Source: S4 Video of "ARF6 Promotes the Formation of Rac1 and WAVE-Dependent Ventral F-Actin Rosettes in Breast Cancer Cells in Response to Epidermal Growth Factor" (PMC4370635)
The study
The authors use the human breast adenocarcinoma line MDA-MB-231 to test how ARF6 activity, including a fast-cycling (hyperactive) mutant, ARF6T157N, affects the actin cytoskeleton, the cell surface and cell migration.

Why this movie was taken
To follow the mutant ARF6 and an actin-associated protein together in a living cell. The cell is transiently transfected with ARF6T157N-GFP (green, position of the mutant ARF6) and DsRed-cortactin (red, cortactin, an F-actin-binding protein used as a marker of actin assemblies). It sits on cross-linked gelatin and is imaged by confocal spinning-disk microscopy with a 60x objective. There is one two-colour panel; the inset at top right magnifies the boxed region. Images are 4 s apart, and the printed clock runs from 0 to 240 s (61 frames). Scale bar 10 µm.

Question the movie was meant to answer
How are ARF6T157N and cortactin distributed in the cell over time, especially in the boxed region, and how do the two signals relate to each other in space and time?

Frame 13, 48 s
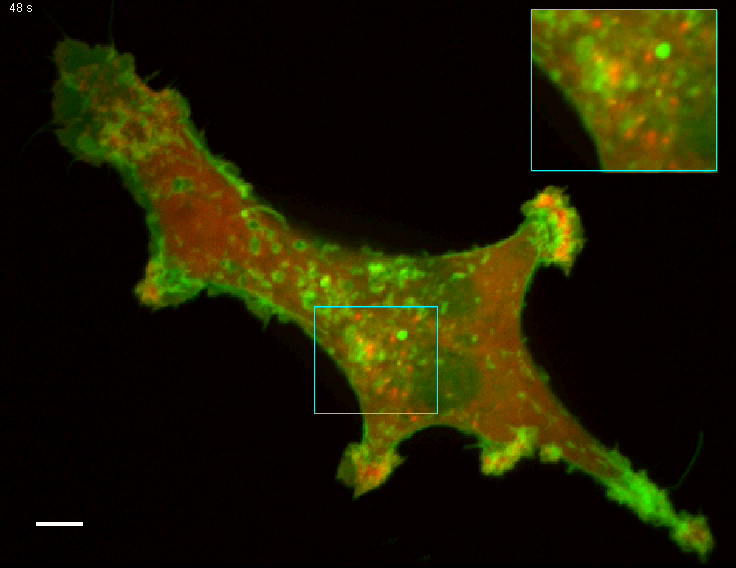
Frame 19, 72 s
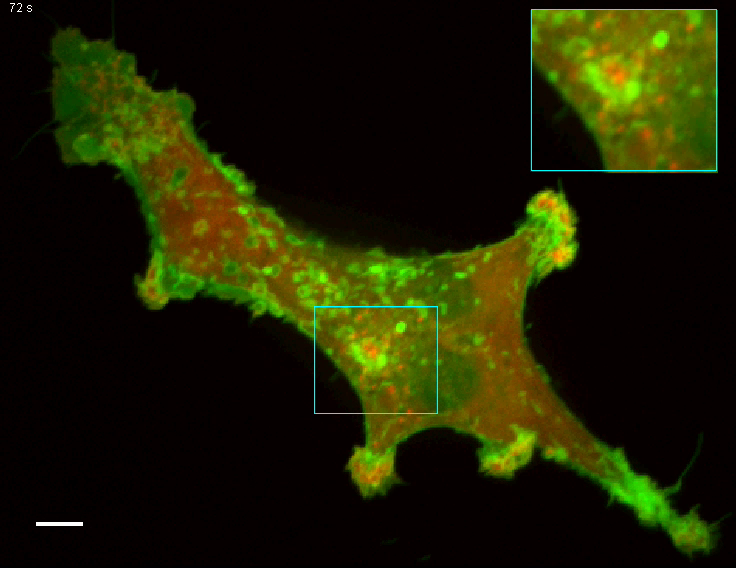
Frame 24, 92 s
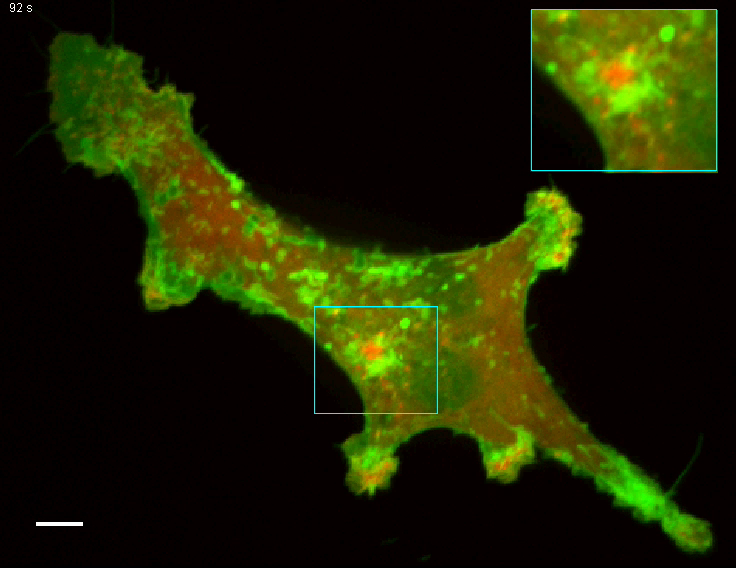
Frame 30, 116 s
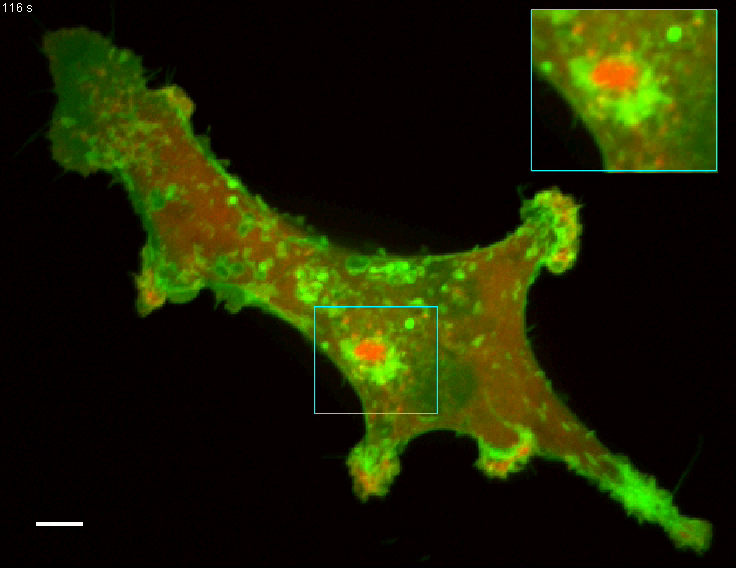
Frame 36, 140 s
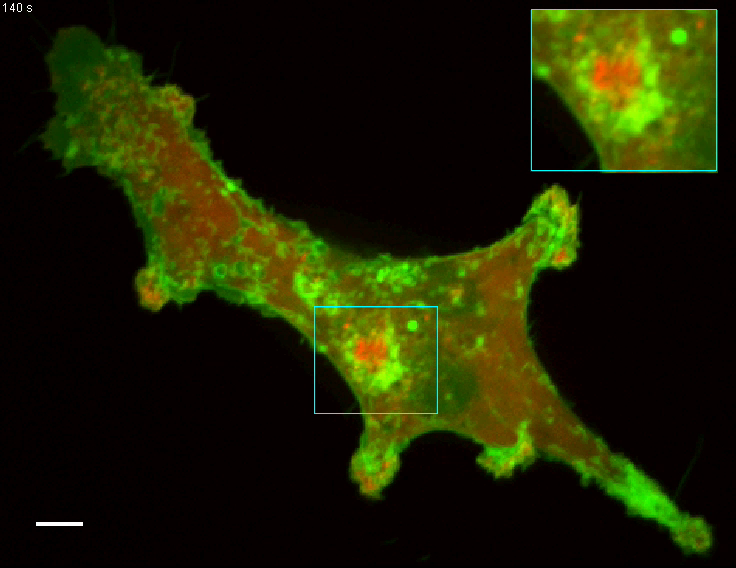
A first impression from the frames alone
ARF6T157N and cortactin assemble together, then ARF6 is cleared from the actin core and kept as a border, at three separate sites. Seen: at each site both signals first rise in one mixed patch. Mutant ARF6 then falls at the centre and strengthens around it while cortactin stays in the middle (box by about 72-116 s, second site from about 148 s, third site from about 228 s). Repetition at different sizes and start times argues against a chance arrangement of vesicles. Known: the cortactin-binding ARF GAP ASAP1/AMAP1 links GTP-ARF6 to invasive actin in this line, and a fast-cycling mutant can still hydrolyse GTP. Inference: the maturing actin core may recruit a GAP that releases ARF6 locally, giving negative feedback, or dense branched actin may simply displace ARF6-bearing membrane. The movie does not separate these.

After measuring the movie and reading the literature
ARF6 forms a border around cortactin patches
In one breast cancer cell, mutant ARF6 fades from the middle of a cortactin-rich patch and becomes its border at two clear places and one weaker one; the authors already show this for the main patch as an ARF6 wave with cortactin behind it, and why ARF6 leaves is untested.

What goes against the claim comes first. This is one cell. The change from ARF6 core to ARF6 border is clear at two of the three named sites. A detector that did not know the sites found four lasting interior patches; two end clearly below their surroundings (0.88, 0.92), two do not (0.98 each). None of seven lasting cortactin-rich patches at the cell edge loses ARF6 this way. No test of the mechanism can be run on this movie.

What is seen: in the box, ARF6 gathers, a cortactin focus appears in it, and ARF6 opens into a ring that grows at about 1.9 um per minute. Core ARF6 falls from 1.43 to 0.96 of the cell median while cortactin climbs. The two signals do not start as one mixed patch there: ARF6 rises about 40 s before cortactin at the same pixels. Core ARF6 goes back to about the surrounding level, and cortactin also fades from the centre later.

This is what the source paper reports for the same box: an ARF6 front wave and a cortactin back wave, with split-channel gallery and kymograph. The TIRF movies of cortactin alone show patches opening into rings and arcs in two of two.

The second site is the part not in print. Both proteins start within about a frame, then ARF6 leaves the core (core-to-flank 1.39 to 0.70) and remains at the rim. Here ARF6 does not lead: cortactin reaches half its rise as early or earlier at every radius, although ARF6 peaks and falls sooner. The patch is small and colour compression blurs red, so this is one suggestive event. The third site began rich in ARF6 membranes and shows a hole only in the last four frames; it supports little.

On cause: GAP-driven release is plausible, since ARF GAPs act on circular ruffles, but it is not shown, and the edge patches say that cortactin-rich actin alone is not sufficient. Displacement of any membrane protein is made less likely by those patches and by Rac1G12V-GFP, which stays on cortactin structures in the one S8 movie; that is a different driver and shape. Membrane relief in an unstated z-projection is still open.

Verdict: real for the box and site 2, essentially in the source paper, mechanism untested. A neutral membrane dye and Q67L ARF6 at 4 s intervals would separate the causes.

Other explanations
1) GAP-driven release in the actin core, about 25% as the cause. For: a fast-cycling mutant can hydrolyse GTP (established knowledge); ARF GAPs including ASAP1 localise to circular dorsal ruffles and ASAP1 suppresses them dependent on GAP activity. Against: 0 of 7 persistent edge patches rich in cortactin lost ARF6, so cortactin-rich actin alone is not enough. No GAP or nucleotide state is seen.
2) Steric displacement of membrane by dense actin, about 10%. Against: the same edge patches; and in S8 Rac1G12V-GFP stays on cortactin structures (core/flank 2.0-2.8 in 6 of 6 frames, correlation about 0.9 from frame 16 on). S8 is one cell with linear structures driven by Rac1 itself, so this is weak.
3) Membrane shape or z-projection (bulge, or ARF6 membrane in another plane), about 20%. Z-stacks were recorded, projection not stated; not excluded. The restriction to interior patches fits it.
4) Chance vesicle arrangement, bleaching, bleed-through or compression: under 5% for box and site 2; about 35% for site 3, in a vesicle-rich cluster. Colour compression could blur the small site 2 red patch outward and make cortactin look early at its rim.

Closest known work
Nearest, opened: PMC4370635 (source). Same cell, same box, ARF6 front and cortactin back. Left as new: site 2 (joint start, then separation), site 3 (weak), and that persistent edge patches do not do it.
PMC6358971 (opened in part, review): ARF GAPs on circular dorsal ruffles, GAP-dependent suppression by ASAP1; no ARF6 timing in rosettes in the passages read.
Search abstracts only, not opened: PMC3156124 (GEP100-Arf6-AMAP1-cortactin pathway), PMC7177560 (Arf6 with Rac1 recruits WAVE complex components), PMC2851664 (Dictyostelium ventral actin waves with ordered front and back proteins: same kind of zoning, other proteins), PMC4502309 (title: cycling of Rab35 and ARF6 in phagocytosis; analogy only).
The paper's reference 50 (active ARF1/ARF6 mutants and ventral F-actin waves) is known only through the paper's discussion; not found in search.

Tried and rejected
Duplicate frames and saturation: none that matter. Bleaching: median normalisation; core falls while ring rises. Bleed-through: opposite signs; the bright green spot leaves only compression blocks in red. 'Both rise in one patch' rejected for site 3 and mostly for the box. 'Cleared below surroundings' rejected. My first reading that ARF6 leads everywhere was rejected by the site 2 ring timing. 'Three equal sites' rejected: detector 2 of 4 clear. Control that the core/flank measure can report retention: S8. The detector's short tracks (under 20 frames) were not used; several dip to 0.85-0.95.

